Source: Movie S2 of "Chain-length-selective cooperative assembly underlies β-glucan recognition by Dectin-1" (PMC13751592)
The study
The authors ask how Dectin-1, an innate immune lectin receptor, recognises β-1,3-glucans of mixed chain length. They use mass spectrometry, flow-induced dispersion analysis, chemical crosslinking and high-speed atomic force microscopy (HS-AFM) on purified molecules; no cells are filmed.

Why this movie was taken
To watch the two components together at a surface. Laminarin (100 μM), a soluble β-glucan from Laminaria digitata, was first adsorbed on mica, where the paper says it appears as rod-like structures. Recombinant mouse Dectin-1 lectin domain was then added to the liquid (final 0.3 μM). PBS, pH 7.4, room temperature, tapping mode. There is no fluorescent label: the orange scale shows surface topography, with brighter normally meaning higher. Single panel; imaging speed 0.5 s/frame; clock printed in seconds, from 10.00 s (first usable frame) to 350.50 s. The exact moment of protein addition on this clock is not stated. Scale bar 30 nm (shown in the early frame). The image area sits at a different place on the black background in the first and last frames; the reason is not stated.

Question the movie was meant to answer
Does the laminarin-covered surface change after Dectin-1 is added, and if so where, when and how?

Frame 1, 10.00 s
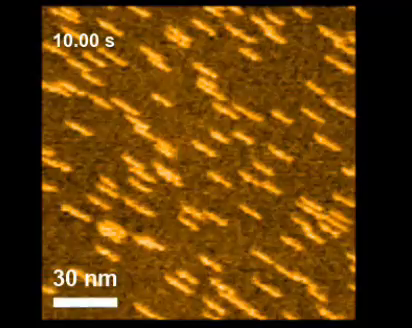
Laminarin, a short algal β-1,3-glucan with occasional β-1,6 branches, lies adsorbed on mica as the ligand layer for Dectin-1. On macrophages and dendritic cells, Dectin-1 recognises such glucans in fungal walls through its calcium-independent C-type lectin-like domain. Signalling through its hemITAM tail and Syk is thought to require receptors to cluster on the ligand. Here only the purified lectin domain is used, a globule probably 3–4 nm across, so the experiment probes recognition and assembly, not signalling.

The glucan is still in discrete rods, mostly about 10–15 nm long, separated by bare mica. That is somewhat longer than one extended chain of 20–30 glucoses would be, so a rod may hold several chains, perhaps in a helix or joined end to end, but topography cannot count strands. Nearly all the rods share one orientation, probably because the mica lattice guides their adsorption. Some join end to end into longer lines, and others pack side by side, as in the close-up, so laminarin already associates with itself on this surface.

No rounded particles stand out as Dectin-1. One compact, thicker patch could be packed rods. Protein may be absent, not yet bound, or too mobile to image, so this serves as a provisional baseline.

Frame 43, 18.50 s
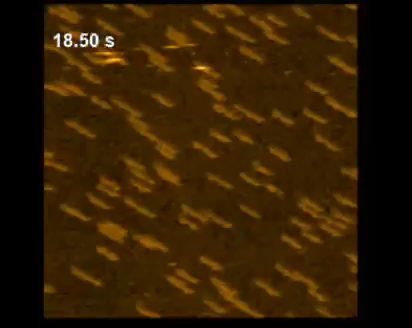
Laminarin stays firmly adsorbed, with nearly every rod keeping its place and orientation, while the first tall visitors touch it. A short streak crosses the margin of the layer at 10.50 s, and at 16.50 s a compact body sits among rods near one corner, partly hidden by the printed clock. It held still while many scan lines crossed it, yet was absent at 16.00 s and gone by 17.50 s. If it was Dectin-1, one domain or small group landed and left within about a second and a half.

At 18.50 s three or so further sites carry short streaks, all on or beside rods rather than on open mica. Each spans only a few scan lines, so that object moved or left within a fraction of the half-second scan. The rods look dimmer probably because the height scale has stretched to fit taller objects. Drifting material or tip disturbance could look similar, and so few contacts cannot show binding.

One rod at the free end of an end-to-end chain disappears between 14.0 and 15.5 s and does not return, so it probably desorbed or was pushed off by the tip; end-to-end contacts can evidently be lost. The compact patch is no taller than its neighbours, which supports packed laminarin rather than protein.

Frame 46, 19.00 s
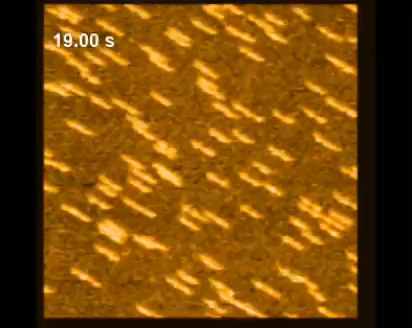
Whatever touched the glucan layer at 18.50 s has gone half a second later, leaving no lasting complex. At each of the three sites the laminarin rods lie where they were, unbroken and in the same orientation, with no rounded particle left on or beside them. The contact therefore neither stripped the glucan off nor reorganised it. The rods also regain their contrast all at once across the field, which supports the earlier reading that a few tall objects had stretched the height scale, rather than the laminarin itself thinning.

If the visitors were Dectin-1 domains, their stay was well under a second, as expected if a single lectin domain holds one short glucan weakly and lasting attachment needs several domains or longer ligand. A brief disturbance of the tip, or drifting material, fits equally well. The tightly packed rods in the close-up show no rearrangement beyond frame-to-frame flicker, so assembly has not visibly begun.

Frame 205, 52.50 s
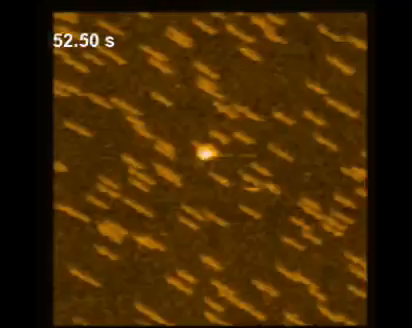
Laminarin now captures tall, compact bodies, probably single Dectin-1 domains or small groups, but only for moments. After streaks at 21.00–23.00 s, a run of visits begins at 26.00 s: nearly every sampled scan until 31.00 s holds a body, usually one at a time and at a new site, on rods scattered across the field. The vacated rods reappear in place. One molecule hopping between ligands and several arriving in turn would both look like this. The run then stops, and from 32.50 to 52.00 s the sampled scans show no compact body within the field, only brief streaks or margin contacts such as those at 47.00 and 47.50 s.

At 52.50 s another body covers most of a single rod that was bare half a second earlier, leaving only the rod's tip showing. It stayed put while many scan lines crossed it, which needs only tens of milliseconds. Tip broadening blurs its size, so one domain cannot be told from several. In other work laminarin promotes cooperative oligomerisation of this domain, with a Hill coefficient near 3 [PMC7915573].

Landing repeatedly on rods rather than open mica argues for glucan recognition over drifting debris. Elsewhere the glucan is undisturbed, and the rods dim whenever a tall object appears, further supporting height rescaling.

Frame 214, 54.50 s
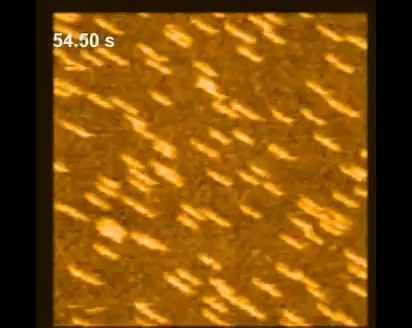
The particle that covered a laminarin rod has let go: by 53.00 s the rod is bare again, in the same place and orientation. The rod was also bare at 52.00 s, so if this was Dectin-1, it landed and left within one second, without dragging the glucan off the mica. Such a short stay would suit a domain, or small group of domains, holding one short glucan through few contacts, though the tip could have knocked it loose.

Visitors keep arriving. A tall streak appears beside an end-to-end rod chain at 53.00 s, and another crosses the tightly packed rods at 53.50 s; neither leaves a body behind at 54.50 s. Packed glucan, which should offer several neighbouring sites, therefore does not yet retain protein either. Faint low streaks at 54.50 s could be mobile molecules or scan noise. The layer probably remains in a sampling phase, with no lasting complex or visible oligomer.

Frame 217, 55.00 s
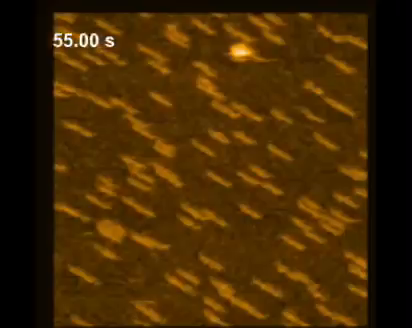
A tall, compact particle, probably a Dectin-1 lectin domain or small group of domains, has again landed on laminarin, within half a second of the rod being bare. It covers one end and much of a single, fairly isolated rod, so it too is on glucan rather than open mica. It held still for many scan lines, unlike the streaks, but one frame cannot show how long it stays. The thin trail beyond the rod's far end could be a molecule moving as the tip passed, or the tip losing contact behind a tall object.

Another body on a lone rod, after several earlier single-rod visits, suggests that one short glucan is enough for capture, though not yet for retention; a drifting aggregate would be unlikely to pick rods each time. The faint low streaks of 54.50 s are gone, so they were transient. Elsewhere the rods only dim, as expected from height rescaling, and keep their places and orientation. Protein still reaches the layer sparsely, with no visible spread from rod to rod.

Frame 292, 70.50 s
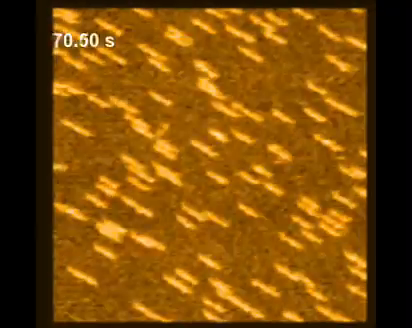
Laminarin still releases its tall visitors, probably Dectin-1 domains or small groups, but a few now outlast one scan. The isolated rod occupied at 55.00 s is bare by 55.50 s. A body cut off by the field's corner stays in view from 57.00 to about 59.50 s. Another settles on an end-to-end rod chain at 59.50 s, is still there at 60.00 and 60.50 s, and has gone by 61.00 s, a stay of roughly 1 to 1.5 s. At 67.50 and 68.00 s one lies beside the packed rods, with thin arms reaching neighbouring rods in the second scan. These arms could be a domain moving between adjacent glucans, or tip disturbance. By 70.00 s that site is clear and the rods are separate, in their former places.

Chains and packed glucan thus attract visitors as lone rods do, and hold some for a second or so, perhaps because neighbouring chains allow quick rebinding; lasting attachment is not yet seen. A small, low spur at 70.50 s, lying across the common rod direction beside the compact patch, could be loosely held glucan or protein, but needs to persist before it counts as assembly.

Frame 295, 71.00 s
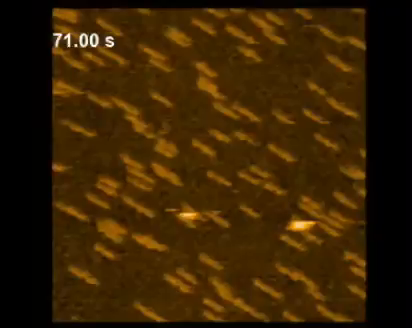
Dectin-1, if these tall visitors are protein, is now touching laminarin at two places within one half-second scan. One body covers much of a rod at the edge of the tightly packed group. The other crosses neighbouring rods near an end-to-end pair, with thin streaks to either side. Both sites were bare glucan at 70.50 s, so each visitor arrived within about half a second. The body by the packed rods has a straight edge along the scan direction, as expected if it landed or left between scan lines. The two lie on nearby lines, so a brief tip disturbance could contribute, though their position on glucan favours molecules sampling ligand.

Two contacts in one scan may reflect chance or more frequent arrivals; neither shows cooperative recruitment. The other rods keep their places, their dimming matching height rescaling. The low spur has nearly vanished relative to its neighbours, so it was probably loosely held material rather than the start of assembly.

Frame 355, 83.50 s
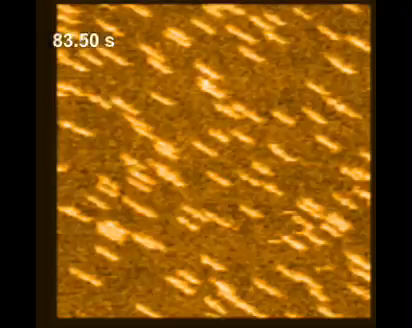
Arrivals at the laminarin layer look more frequent now, and some visitors, probably Dectin-1 domains or small groups, hold one site through several scans. One body stays on a rod near the upper edge from 72.50 to 73.50 s. A neighbouring edge site is occupied in each sampled scan from 74.50 to 78.00 s, though cut off by the margin. Another body lands at 79.50 s and is still on the same site at 81.00 s. Others last a single scan, so up to three are present at once. By 83.00 s the field is essentially clear again, with the rods where they were. Stays of one to a few seconds fit reversible binding, with quick rebinding as an alternative to one continuous contact. Many visits cluster along one side of the field, so a few objects moving between rods could account for some of them. The rods' sudden contrast at 83.50 s fits height rescaling.

One possible exception to release is in the packed group, where neighbouring rods, separate at 79.50 s, appear joined into a thicker patch at 82.00 and 83.50 s. It is no taller than laminarin, so shifted glucan or a low, retained molecule are both possible. The low spur has not returned.

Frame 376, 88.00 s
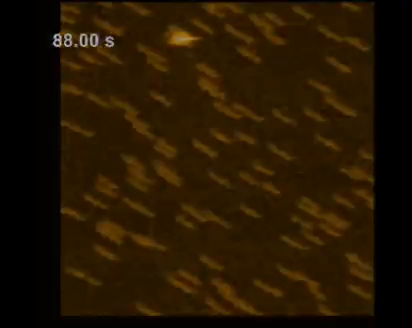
The laminarin layer passes through a quiet spell, then captures another tall visitor, probably one Dectin-1 domain or a small group. From 84.50 to 87.50 s the sampled scans show no compact body, only brief streaks at 84.50 s, so the busier run of arrivals did not build steadily. Chance encounters, or a few molecules wandering in and out of the field, would explain such bursts better than growing recruitment.

At 88.00 s a body covers a broad rod, perhaps two glucans side by side, that was bare half a second earlier. It stands well above the glucan, as the strong height rescaling suggests, and its thin trail along the scan direction could be movement or the tip losing contact. Whether a doubled ligand holds it longer cannot be judged from one scan.

The possible exception in the packed group weakens: its rods look separate again around 85.50 s and merged by 87.00 s, so the joining is probably flicker or loose contact, not retained protein. Elsewhere the glucan stays in place.

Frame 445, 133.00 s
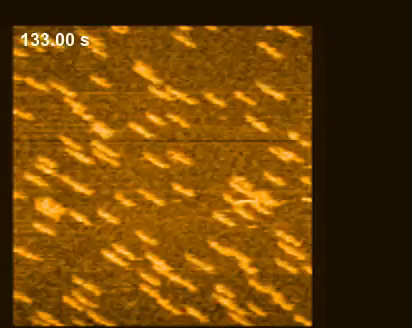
Laminarin now holds a visitor, probably a Dectin-1 domain or small group, for about four seconds at the edge of the packed rods. The recording is not continuous: one rod carries a body at 89.50 and 90.00 s, then the movie fades out near 92 s and resumes near 125 s, so some 33 s of behaviour is missing. After the cut, one body on a rod stays from at least 127.00 to 128.00 s, and another from 128.00 to 128.50 s. The packed-rod visitor is present from 128.50 to 132.50 s in every sampled scan and has left by 133.00 s. One to three bodies occupy each scan in this stretch, more than before the cut, but all are released. Close neighbouring chains may favour retention or rebinding, though one case cannot show it.

At 133.00 s the packed rods look joined and crossed by thin streaks. Mobile protein is possible, but similar streaks beyond the group and a lost scan line also suggest tip disturbance.

Most glucan keeps its pattern, but about seven rods in the shared field vanished during the cut, including three isolated neighbours in the middle, and at least one appeared at a new place. Whether protein, the tip or spontaneous desorption moved them went unseen.

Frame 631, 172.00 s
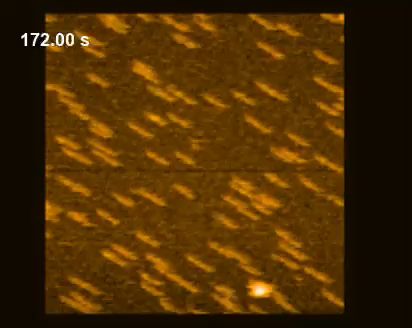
Laminarin holds some visitors, probably one or a few Dectin-1 domains, for several seconds at a time. A body on a broad rod stays from 138.00 to about 140.50 s. After a quiet spell to about 151 s, arrivals come in a burst: at 155.50 s five bodies sit on separate rods, and all five sites have cleared within about two seconds.

The longest stay so far follows. In a small cluster of rods, one body is present at the same site in every sampled scan from 158.50 to 165.50 s, about 7 s. From 162.00 to 163.50 s a second body sits on the neighbouring rod, close enough to touch it in some scans. The newcomer leaves first and the older one remains. Contact between neighbours is therefore possible without both being retained, and one pair cannot show cooperative holding. By 166.00 s streaks cross the cluster, and its rods are bare and in place by 167.50 s, so even this attachment was reversible.

At 158.50 s, streaks running nearly across the field look like tip disturbance; the glucan survives them. A body covering part of an end-to-end chain at 172.00 s has been there since 168.00 s. The packed rods are separate again, so their joining at 133.00 s was not lasting assembly.

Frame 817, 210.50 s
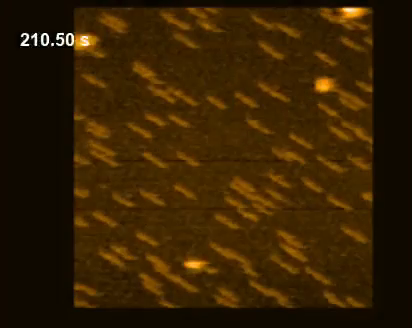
Laminarin keeps a minority of visitors, probably Dectin-1 domains or small groups, for several seconds while most sites turn over within one or two scans. The body on the end-to-end chain is present in nearly every sampled scan from 168.00 to about 179 s, shifting slightly along it, so it stayed or rebound at once. The chain is then bare for about 6 s, and the body lying half a rod-length along at 185.00 s is a separate, brief arrival. One rod near the side holds a body from 195.50 to about 200.50 s. Another body, just below the packed rods, stays from 202.50 to 205.00 s. A site near the lower edge is occupied around 197.50 s, bare for several seconds, then occupied again at 204.50 s, showing that one glucan can be reloaded.

A tall body at the field's corner, among rods, is in view from about 177 s, though only its edge shows at first, and persists to 210.50 s, over 30 s. It could be a retained complex, perhaps held by several domains, but an aggregate stuck to mica remains possible: the edge cuts it off, and drift brought it into view, so its arrival was unseen.

Up to about six bodies share one scan. The vacated chain is intact and the packed rods show no lasting assembly, so binding still leaves the glucan in place.

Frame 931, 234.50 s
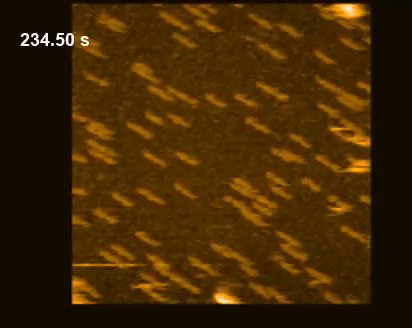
A laminarin rod disappears just after a tall visitor, probably a Dectin-1 domain or small group, sits on it. The rod lies just below the packed group and is bare and intact at 232.00 s. A compact body covers it at 232.50 s, a bright streak runs along the same scan lines at 233.00 s, and by 234.00 s both body and rod are gone. The visitor may have carried the glucan away, or the tip may have swept off both; the timing links them but does not choose. Its earlier visitors, including two touching bodies near 215 s, had left it in place.

Most other binding is still brief and harmless to the glucan. A body sits on the packed rods at 221.00 and 222.00 s and leaves them separate. One rod is occupied around 226.00 s, bare from 227.00 to 230.00 s, and occupied again at 230.50 s, so it was reloaded rather than held. Several stays last about 2 s.

The tall corner body is present in every sampled scan, now spanning over 55 s, and drift reveals more of it over the rods. A retained multi-domain complex fits better than before, though a stuck aggregate remains possible. Occupancy swings between one body besides the corner and at least five, so it is fluctuating rather than clearly building.

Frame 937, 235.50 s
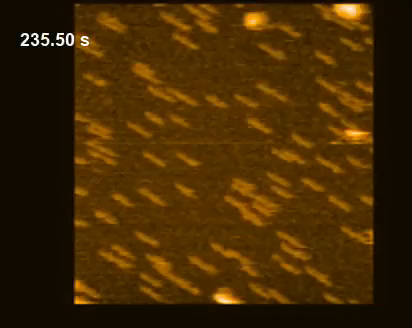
Scans half a second apart now show Dectin-1-like visitors, probably single domains or small groups, leaving laminarin at different rates. The ragged sites of 234.50 s clear by 235.00 s, exposing intact rods, so those visitors were mobile or letting go without pulling off glucan. A body near the lower edge appears at 235.00 s and is gone by 235.50 s. Another has covered a previously bare rod near the upper edge by 235.00 s and is still there at 235.50 s, so it held through successive scans.

Two further bodies, one at the corner and one cut off by the lower edge, appear in all three scans. The lower one looks broad and streaked at 235.00 s, so it may have moved or been joined briefly by another. At the side margin, tall streaks keep changing shape over a few adjacent rods, as if a domain were hopping or rebinding between close ligands, though tip disturbance could contribute.

The rod lost below the packed group has not returned, which supports desorption or displacement.

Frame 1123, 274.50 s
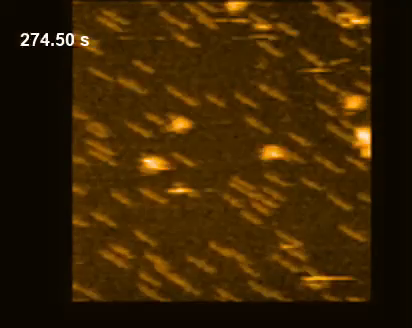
Laminarin now carries more tall visitors, probably single Dectin-1 domains or small groups, but still exchanges them. About three compact bodies per scan between 250 and 262 s become about seven by 274.50 s, with up to a dozen near 270 s. The extra load comes mainly from more arrivals: over half the visits still appear in one sampled scan only. A minority hold longer, such as one body on a rod from about 240.50 to 247.00 s and another from 255.50 to about 263 s. At the crowded margin one site is occupied almost without a break from 250 to about 265 s, by one complex or by rebinding among close rods.

Two neighbouring rods occupied around 249.00 s are bare by 252.00 s; one is covered again near 270.50 s and at 274.50 s, so the same glucan is reused.

The corner body does not behave like an aggregate fixed to mica. From about 266 s its old site is empty and a body sits several nanometres further in, held through most scans to 274.50 s, when it looks ragged. The complex may have shifted between close rods, or been replaced.

A broad rod and part of its chain are intact at 250.50 s and gone at 252.00 s, with rods in new positions nearby. At 251.50 s dense streaks fill exactly that band of scan lines, so the tip probably swept the glucan, though loose material caught under it could also contribute.

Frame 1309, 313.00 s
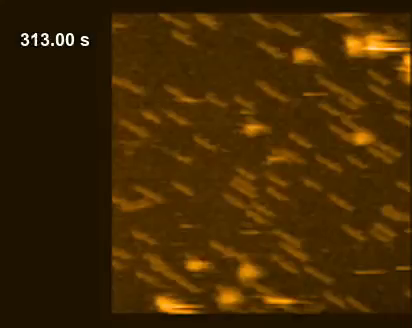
Laminarin now carries its most sustained load of tall visitors, probably Dectin-1 domains or small groups. About seven bodies per scan up to 288 s become nine or ten by 300–313 s, although drift is also bringing fresh, occupied glucan into view. Arrivals have increased more than stays have lengthened, so the load looks like faster turnover plus a few long residents.

Those residents are not all single lasting complexes. A site among close rods at the margin is occupied for most of the interval, but it is briefly empty near 282 and 284.50 s, so at least part of its occupancy is rebinding. A nearby rod holds a body from about 289.50 to 300.50 s, is bare until about 305 s, is covered again to about 307.50 s, then bare and intact. Another rod is occupied for about 23 s to 290 s, and a lower-edge site from about 297 s onward. Binding remains reversible, without spreading into a continuous protein layer.

The corner site is refilled near 280 s and stays occupied until drift cuts it off.

A bent, low structure crossing the common rod direction is absent at 310.50 s, present at 311.50 s where separate rods had lain, touched by a tall body at 312.00 s and still there at 313.00 s. Shifted laminarin joining two rods is likely, with low, loosely held protein as an alternative.

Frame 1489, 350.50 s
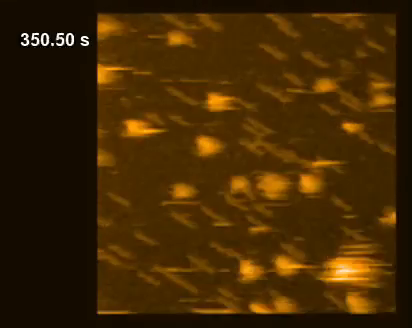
Laminarin binding has tipped from scattered sampling toward build-up. Tall bodies, probably Dectin-1 domains or small groups, rise from about ten per scan before 326 s to about fourteen from 326 to 338 s, peak near twenty around 335.50 s, and then fluctuate with about twenty again at 350.50 s. Many cover rods that were bare at 313.00 s, including part of the packed group, so drift alone does not explain the rise. Over half the visits still appear in only one sampled scan, while arrivals are roughly twenty times commoner than before 91 s. The layer therefore fills mainly because capture outpaces release, with a minority held longer.

Several bodies touch on adjacent rods at 338.00 s, but mostly one remains there at 350.50 s, so crowding is still reversible. A site near the lower edge is occupied almost continuously to the end, by one complex or by rebinding. The broad body over part of the packed rods appears only in the last scans, as does a taller, streaked mass nearer the corner; both could be multi-domain assemblies, though tip disturbance also increases.

The bent structure is covered by a body around 329 s and has resolved by 330.00 s into two separate, aligned rods, so it was probably displaced glucan that could realign. By 350.50 s several rods are no longer visible. Some may lie hidden under protein; the rest has probably moved or desorbed, by Dectin-1 or by the tip.

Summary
Laminarin coats mica as mostly aligned rods, giving the Dectin-1 lectin domain a field of scattered ligands. In life, Dectin-1 reads such β-glucans on fungal walls, and signalling is thought to need clustered receptors; this movie can show only recognition and assembly. At 10.00 s no protein stood out. Tall visitors, probably single domains or small groups, appeared as a compact body at 16.50 s, as streaks at 18.50 s and as a run of bodies on different rods from 26 to 31 s. Before the movie's cut (about 92 to 125 s is not shown) most lasted one scan and left the rod in place. Stays of about 4 s at the packed rods by 132.50 s, 7 s by 165.50 s and over 30 s by 210.50 s followed, by retention or rebinding. Bodies per scan rose from about three near 255 s to about ten by 313 s and up to twenty from 335.50 s. By 350.50 s bodies covered much of the layer, while some glucan had shifted or gone.

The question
Yes for where and when; only partly for how. Discrete rods at 10.00 s become a layer dotted with tall bodies at 350.50 s. Before 250 s almost every visit away from the margins (151 of 154) began on or within about 1.5 nm of a rod, a zone covering only a third of the field, so capture is glucan-directed and scattered, not a front. Visits detected rose from about 0.3 to 6 per second, while over half still appeared in only one sampled scan. Accumulation is therefore mainly faster capture, plus a minority of long residents, possibly oligomers. The paper's movie of Dectin-1 alone shows protein moving too fast on mica to resolve, which supports glucan as what holds these bodies. In other work laminarin drives cooperative oligomerisation of this domain [PMC7915573]. This movie does not prove it: bodies are unlabelled, tip broadening hides domain number, protein addition is untimed, and no protein-free control is shown.

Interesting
1. Rods reload after release: one bare from 227 to 230 s was occupied again at 230.50 s, and one bared near 250 s was covered again from about 270.50 s. Short glucan may be a reusable, low-affinity site. Reuse is fairly certain, the bound molecule's identity less so. Dwell times from every scan, across protein concentrations and with a binding-site mutant, would test this.

2. Neighbours do not guarantee retention. Packed rods held one visitor for about 4 s by 132.50 s, yet released it, and of two touching bodies at 162.00 s one left within about 2 s. Retention may need enough protein to bridge sites, perhaps cooperatively. Confidence is low to moderate. Comparing dwell with and without an occupied neighbour, with height calibration, could test it.

3. Glucan is lost in more than one way. One rod vanished by 234.00 s, just after a body covered it at 232.50 s; a broad rod and part of its chain went at 251.50 s under a band of tip streaks. Dectin-1 might pull chains off mica or gather them, but the tip clearly can disturb them. Laminarin-only scans for equal time and force, plus an unscanned neighbouring area, would separate the two.

